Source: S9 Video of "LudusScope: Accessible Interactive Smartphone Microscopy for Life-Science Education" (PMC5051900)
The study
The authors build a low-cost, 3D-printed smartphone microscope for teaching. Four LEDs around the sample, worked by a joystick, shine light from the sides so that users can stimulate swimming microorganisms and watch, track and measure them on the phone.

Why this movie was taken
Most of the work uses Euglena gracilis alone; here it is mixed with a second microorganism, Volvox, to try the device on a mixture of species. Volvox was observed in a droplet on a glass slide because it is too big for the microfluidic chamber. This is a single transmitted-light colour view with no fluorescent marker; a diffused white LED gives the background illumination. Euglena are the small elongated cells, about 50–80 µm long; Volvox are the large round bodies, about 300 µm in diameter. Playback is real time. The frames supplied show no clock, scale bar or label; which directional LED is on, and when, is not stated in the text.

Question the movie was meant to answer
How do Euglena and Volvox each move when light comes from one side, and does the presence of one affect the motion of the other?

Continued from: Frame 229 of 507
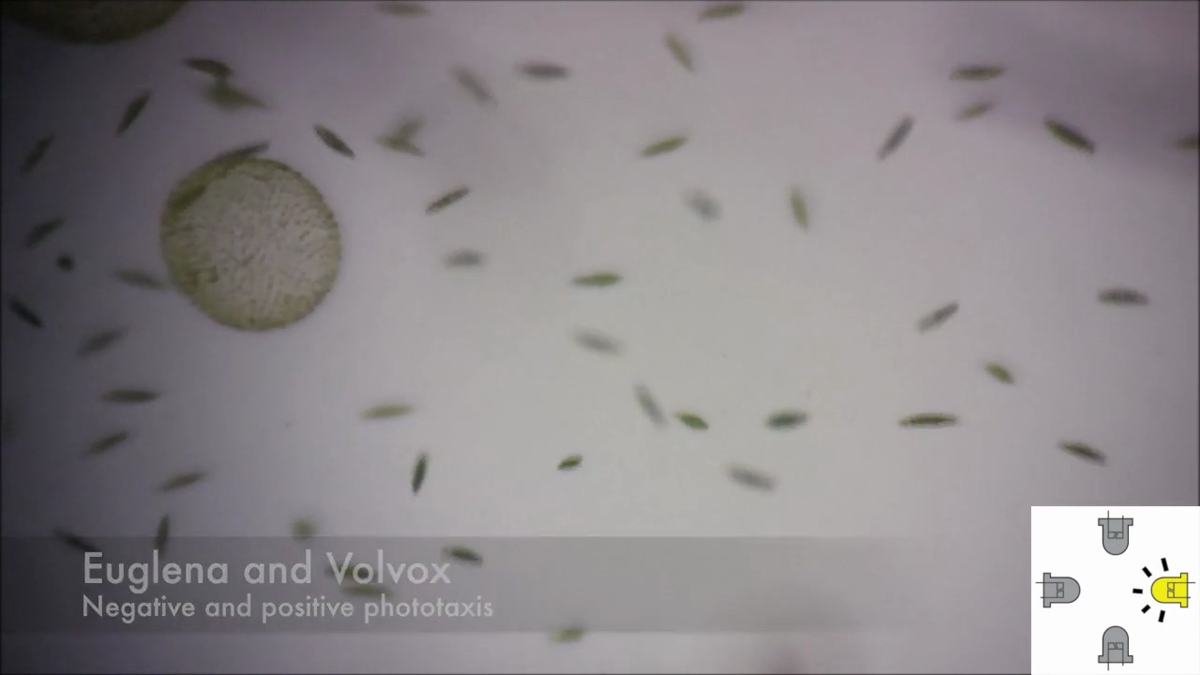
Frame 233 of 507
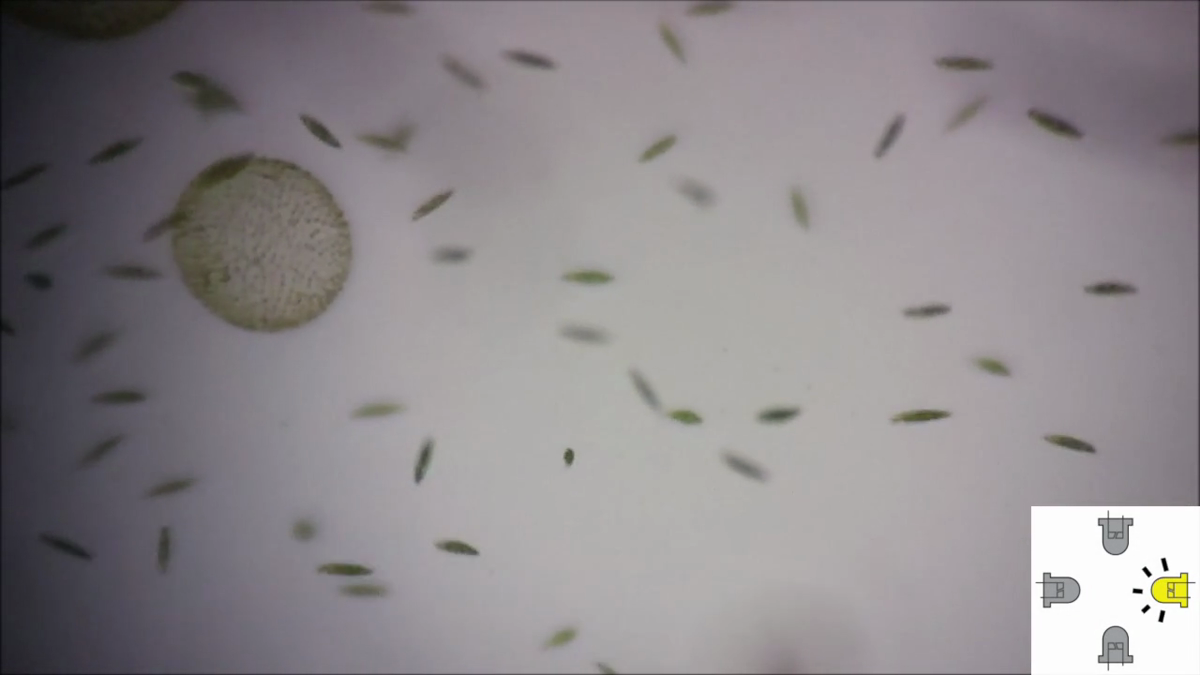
The Euglena keep being swept past the Volvox without deflecting it. The cell that was over the colony's upper part now emerges from its trailing rim, after nearly a body length of rapid travel in only four frames. The one that tilted at the upper rim has crossed onto the silhouette without bouncing and is speeding up as it does so, which fits entry into the colony's rearward flagellar current better than a collision. The colony advances another 6% of its diameter lampward at an unchanged pace.

Several Euglena behind the colony also swim unusually far, and one covers most of a body length while swinging closer to the light axis. Slower neighbours, including one close to the trailing side, suggest that the fast stream is local, not a broad wake.

The small cell near the lower middle shortens further and swings smoothly to crosswise, barely travelling. Seen almost end-on, a modest conical wobble could sweep its projected axis this fast, so the swing need not be a large phototactic turn.

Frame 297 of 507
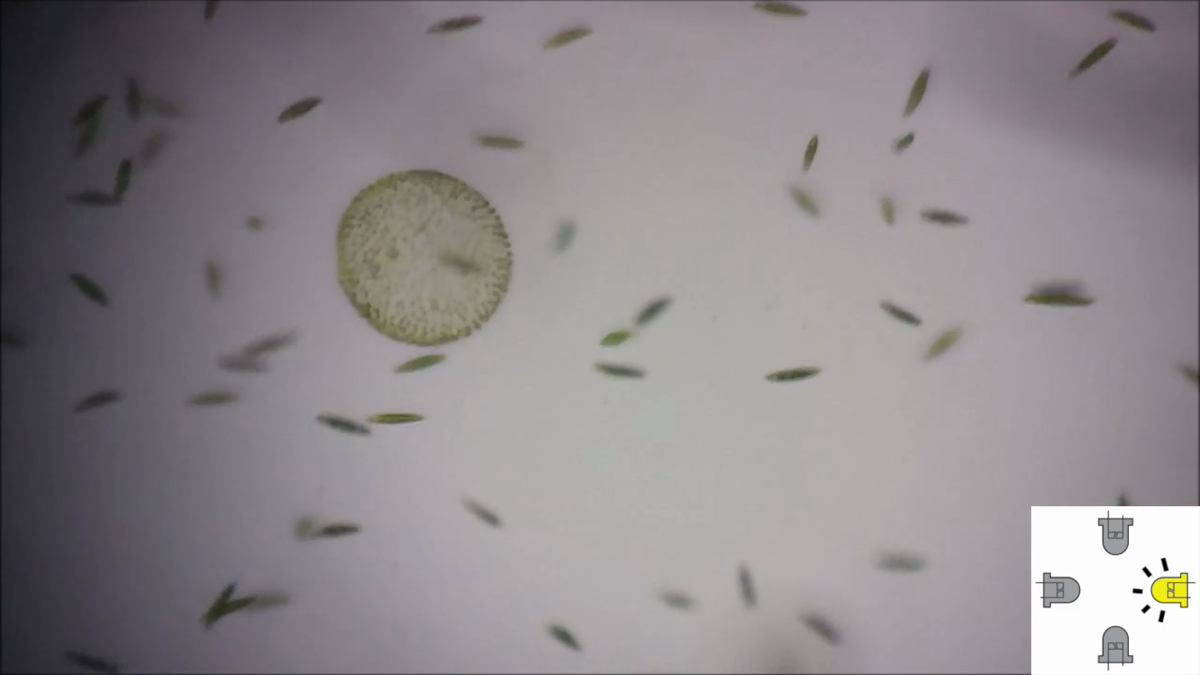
The nearer Volvox keeps its course toward the lamp, advancing about nine-tenths of its diameter at a nearly constant pace with slight sideways slip. Its surface cells keep sliding crosswise as it spins, somewhat faster by the end. Euglena crossing its silhouette the other way reach two to three times their open-water pace, and one speeds up to about double before slowing almost to a halt behind the colony. The colony's flagellar current therefore probably carries them, and they do not deflect it. The second colony leaves across the light axis, so its phototaxis stays unproven.

The tiny Euglena near the lower middle lengthens into a full spindle, then accelerates away from the lamp, covering about three body lengths close to the light axis. I would therefore correct my last reading: its swing was probably part of a true three-dimensional reorientation, ending in a directed run.

Another central Euglena does the reverse: it swims away from the lamp, slows, swings crosswise and almost stalls before tipping obliquely. A renewed flagellar turning response could do this; contact with the glass is also possible. Many others near both ends of the field remain off axis, so alignment is still incomplete.

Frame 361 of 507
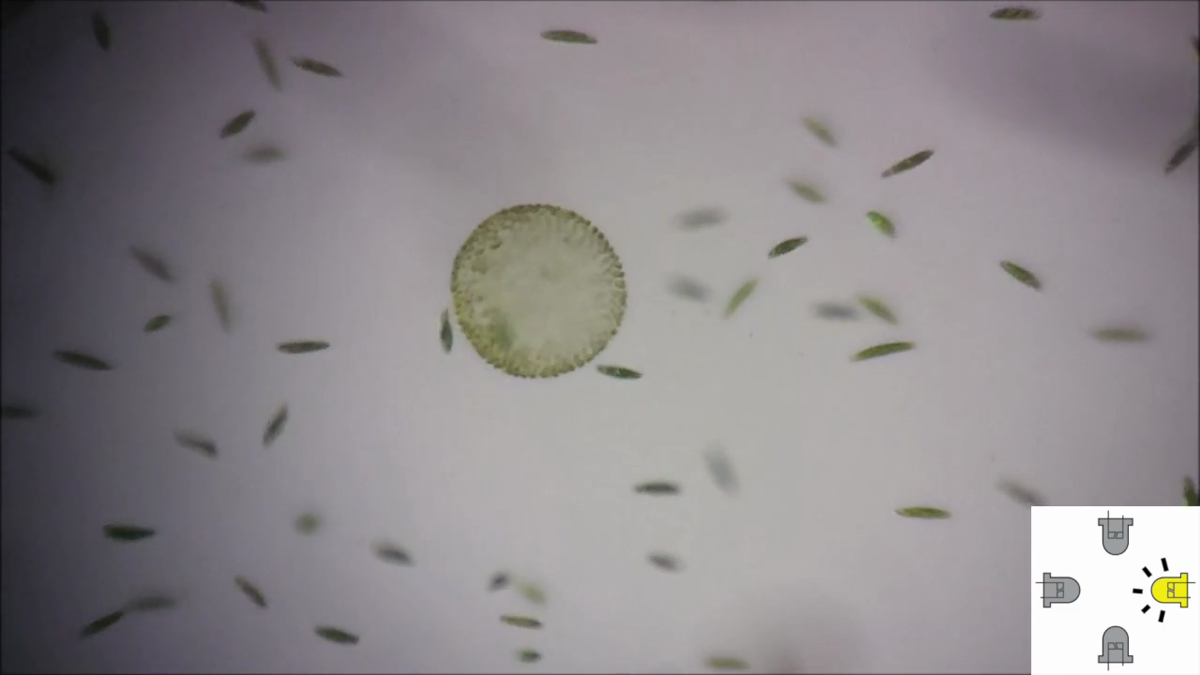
The nearer Volvox still heads for the lamp but more slowly, covering about two-thirds of its diameter against nine-tenths over the previous equal interval, and some sideways slip has returned. Its interior clears while the somatic cells round its rim sharpen, so the focal plane now probably cuts nearer the colony's equator. The colony is therefore probably swimming partly up or down, which would hide some of its travel. Weaker flagellar drive is less likely, because its spin is at least as fast as before.

The colony moves its neighbours more clearly than ever. A Euglena that had stalled just ahead of it tips into a small disc beside the lower rim, re-lengthens, and is swept round to the trailing side at two to three times the usual pace, hugging the somatic cells. Another crosses the silhouette fast and obliquely and leaves at the lower trailing rim, coming into focus afterward. A third, slow and steep ahead of the colony, speeds up as it crosses. Rearward flow from the colony's flagella explains all three better than collisions would, although self-propulsion may add.

Open-water cells retreat about three body lengths, but a cluster nearer the lamp remains steep or oblique, so alignment is still incomplete.

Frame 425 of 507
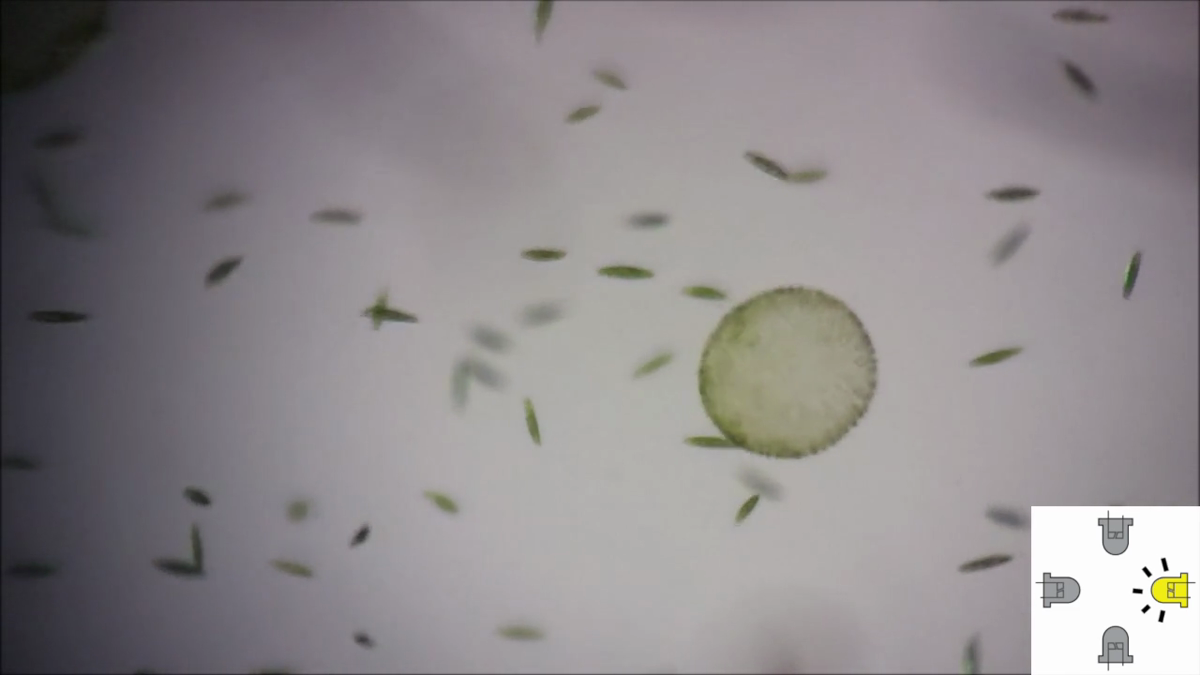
The nearer Volvox is accelerating toward the lamp: it covers about one and a half diameters, and its pace roughly doubles over the interval as both lampward travel and sideways slip grow. It ends about twice as fast as on its earlier steady run, when its focus hardly changed, so levelling out from a climb or dive cannot account for all of this. Stronger flagellar beating, or less drag after moving away from the glass, could. The slow drift runs the other way and does not push it. Another large colony edges in from the far, unlit corner, but its course is too brief to judge.

The colony's flow continues to carry Euglena. One slides along its lower rim and others cross its silhouette at about twice their approach pace. Another, nearly stalled ahead of the lower leading rim, tilts, shifts sideways much farther than the colony does, is carried quickly along the rim, then slows again at the trailing side. One cell within the silhouette barely moves, so not all of them lie inside the current. The colony is not visibly slowed. Several Euglena from the former oblique cluster now run nearly along the light axis past its upper side.

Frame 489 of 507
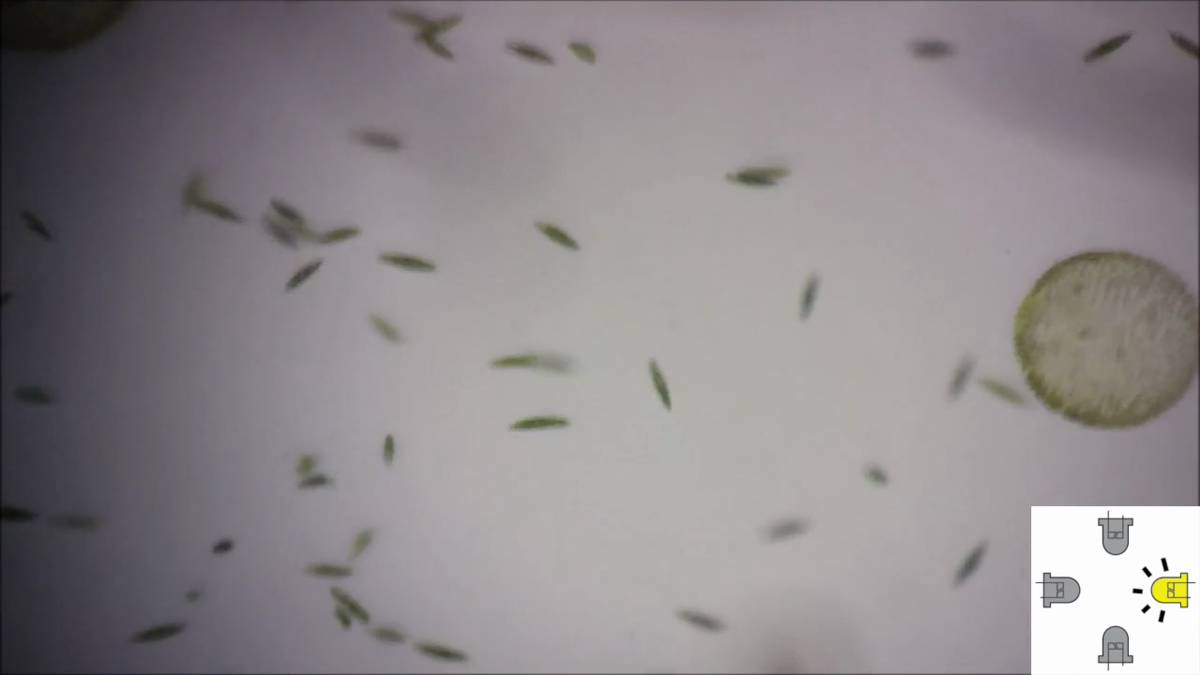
The nearer Volvox reaches the lamp-side edge still swimming fast, covering about 1.8 diameters. Its acceleration has ended, leaving a roughly steady pace. Its sideways slip fades and then reverses, curving its course; flagellar steering or a helical path could do this. Its surface cells return to focus, so its depth is changing again, and they slide crosswise about twice as fast as during its slower run. Faster swimming and faster spin together suggest stronger flagellar drive. The colony in the far corner slides mostly across the axis, so positive phototaxis rests largely on one individual.

The Euglena that slipped along the colony's lower rim resumes a steady retreat of about three body lengths, nearly along the light axis, so being carried past did not lastingly disturb its course.

Two more cross the silhouette from the lamp side, the first turning steep as it does so. Behind the trailing rim, one Euglena then shifts lampward almost as far as the colony, while another beside it retreats. Local entrainment close behind the colony is possible, but so is self-steering.

The lit half now holds fewer Euglena, as expected if cells leave it, although the unlit half has not visibly filled. One central cell swims mainly crosswise.

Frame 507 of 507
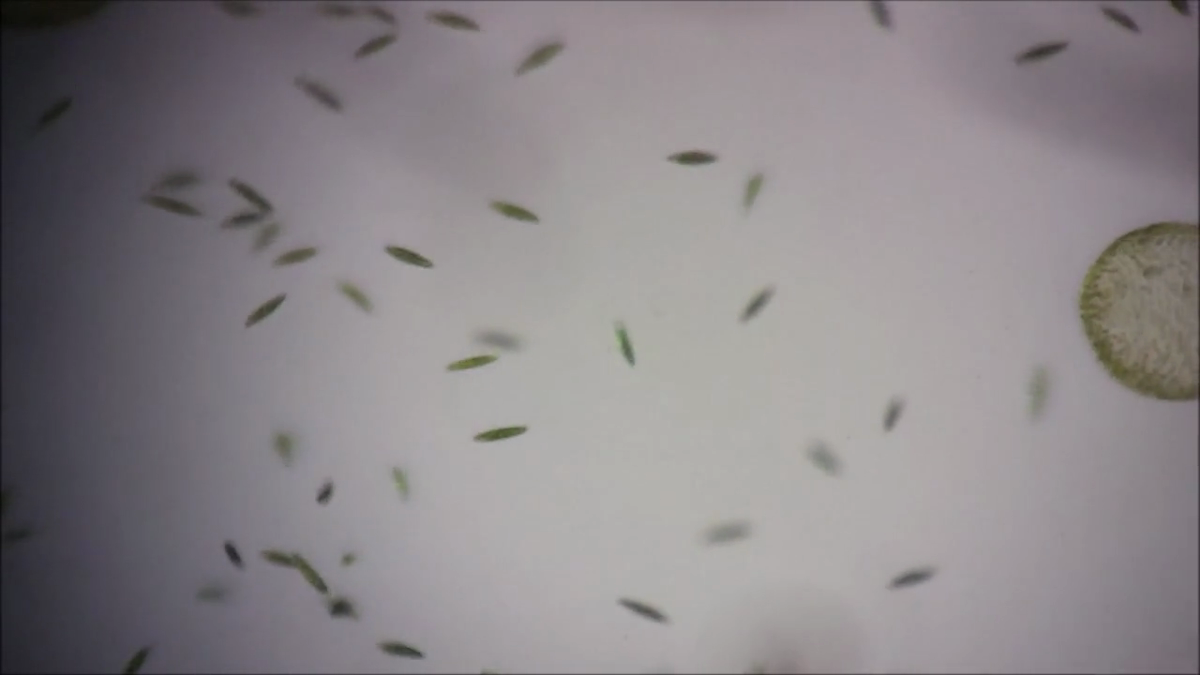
The two species end the clip still on opposite courses. The nearer Volvox leaves at the lamp side, covering another third or so of its diameter at a somewhat slower pace than before, with its reversed sideways slip persisting. The far-corner colony again slides out across the axis, so positive phototaxis still rests mainly on one colony.

The Euglena trailing the Volvox moves lampward at first, then stalls and swings crosswise as the colony pulls ahead. Fading entrainment would look like this, but so would self-steering, especially as its close neighbour retreats throughout.

Other Euglena keep reorienting. One near the lower right turns from steep to almost along the axis, then retreats. Another, left of centre, shortens to a dot and re-lengthens without travelling or fattening, probably tipping through end-on. The lamp diagram fades, but continued retreat gives no sign of a light-off response. Overall, the influence between the species looks one-sided: Volvox has repeatedly speeded or carried nearby Euglena, probably through its flagellar flow, while no passing Euglena has visibly altered the colony's course.

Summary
Two unrelated green swimmers respond to the same side lamp in opposite directions. From other work, a rolling Euglena senses light at its flagellar base, shaded by its eyespot, and steers with one flagellum. A spinning Volvox steers because its lit somatic cells change their beating.

No clock is shown; at about 30 frames per second the clip lasts roughly 17 s. Euglena headings are scattered at frame 1. By frame 7 (about 0.2 s) many retreat from the lamp, though the switch-on moment is unknown. Alignment stays incomplete as cells wobble, tip through end-on and reorient before runs (for example frames 233–297, about 8–10 s). A Volvox enters by frame 87 (about 3 s) and swims lampward, slowly spinning, until it is leaving at frame 507. It slows over frames 297–361, more than doubles its pace over 361–425 (about 12–14 s), then curves. Euglena passing beside it or across its silhouette reach roughly twice their usual pace, then slow again. Suspended specks show a slow drift away from the lamp, which adds to the Euglena's retreat but opposes the Volvox.

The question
Partly answered. Most Euglena swim away from the lit side (frames 7–507), while one Volvox swims steadily toward it (87–507), matching the on-screen title of negative and positive phototaxis. The Euglena result rests on many cells, which travel mainly along their own long axes; the drift is only about a fifth of their pace on average. The Volvox result rests mainly on one, because other colonies slide mostly across the light axis. Without an unlit baseline or a lamp reversal, neither response is proven to be caused by the light.

Volvox does affect Euglena motion. Most cells over the colony or at its rim move about twice as fast as those in open water (151–449), and some are carried round the rim (348–361, 405–425). The colony shows no visible response to them. Flow from its flagella is the likely cause, but the flow itself was not imaged.

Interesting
1. The Volvox slows, then more than doubles its pace (frames 297–425), while its rim sharpens and its interior clears. Swimming partly up or down may explain the slowing. Levelling out cannot explain a final pace about twice its earlier steady run. Its spin is also faster late on (470–490), so stronger flagellar drive is plausible, and less drag away from the glass is another possibility. Tracking in three dimensions while imaging flagellar beating would separate these.

2. Euglena differ strongly under the same lamp: one edges lampward, tips and then runs away from the light (217–297), while another stops retreating and swings crosswise. Differences in roll phase, light adaptation or contact with the glass could explain this. I am confident of the variation, not its source. Repeated switching of the light with tracked individuals would show whether the differences persist.

3. Euglena speed rises with closeness to the colony: little changed beyond about 1.6 colony radii, about double at or over the rim. One stalled cell is swept round to the trailing side (348–361), and another briefly follows behind the colony (472–501). Confidence is high in the speed-up, moderate in flagellar flow as its cause, and low for the following. Tracer beads and depth-resolved tracking, compared with deflagellated colonies, would test this.

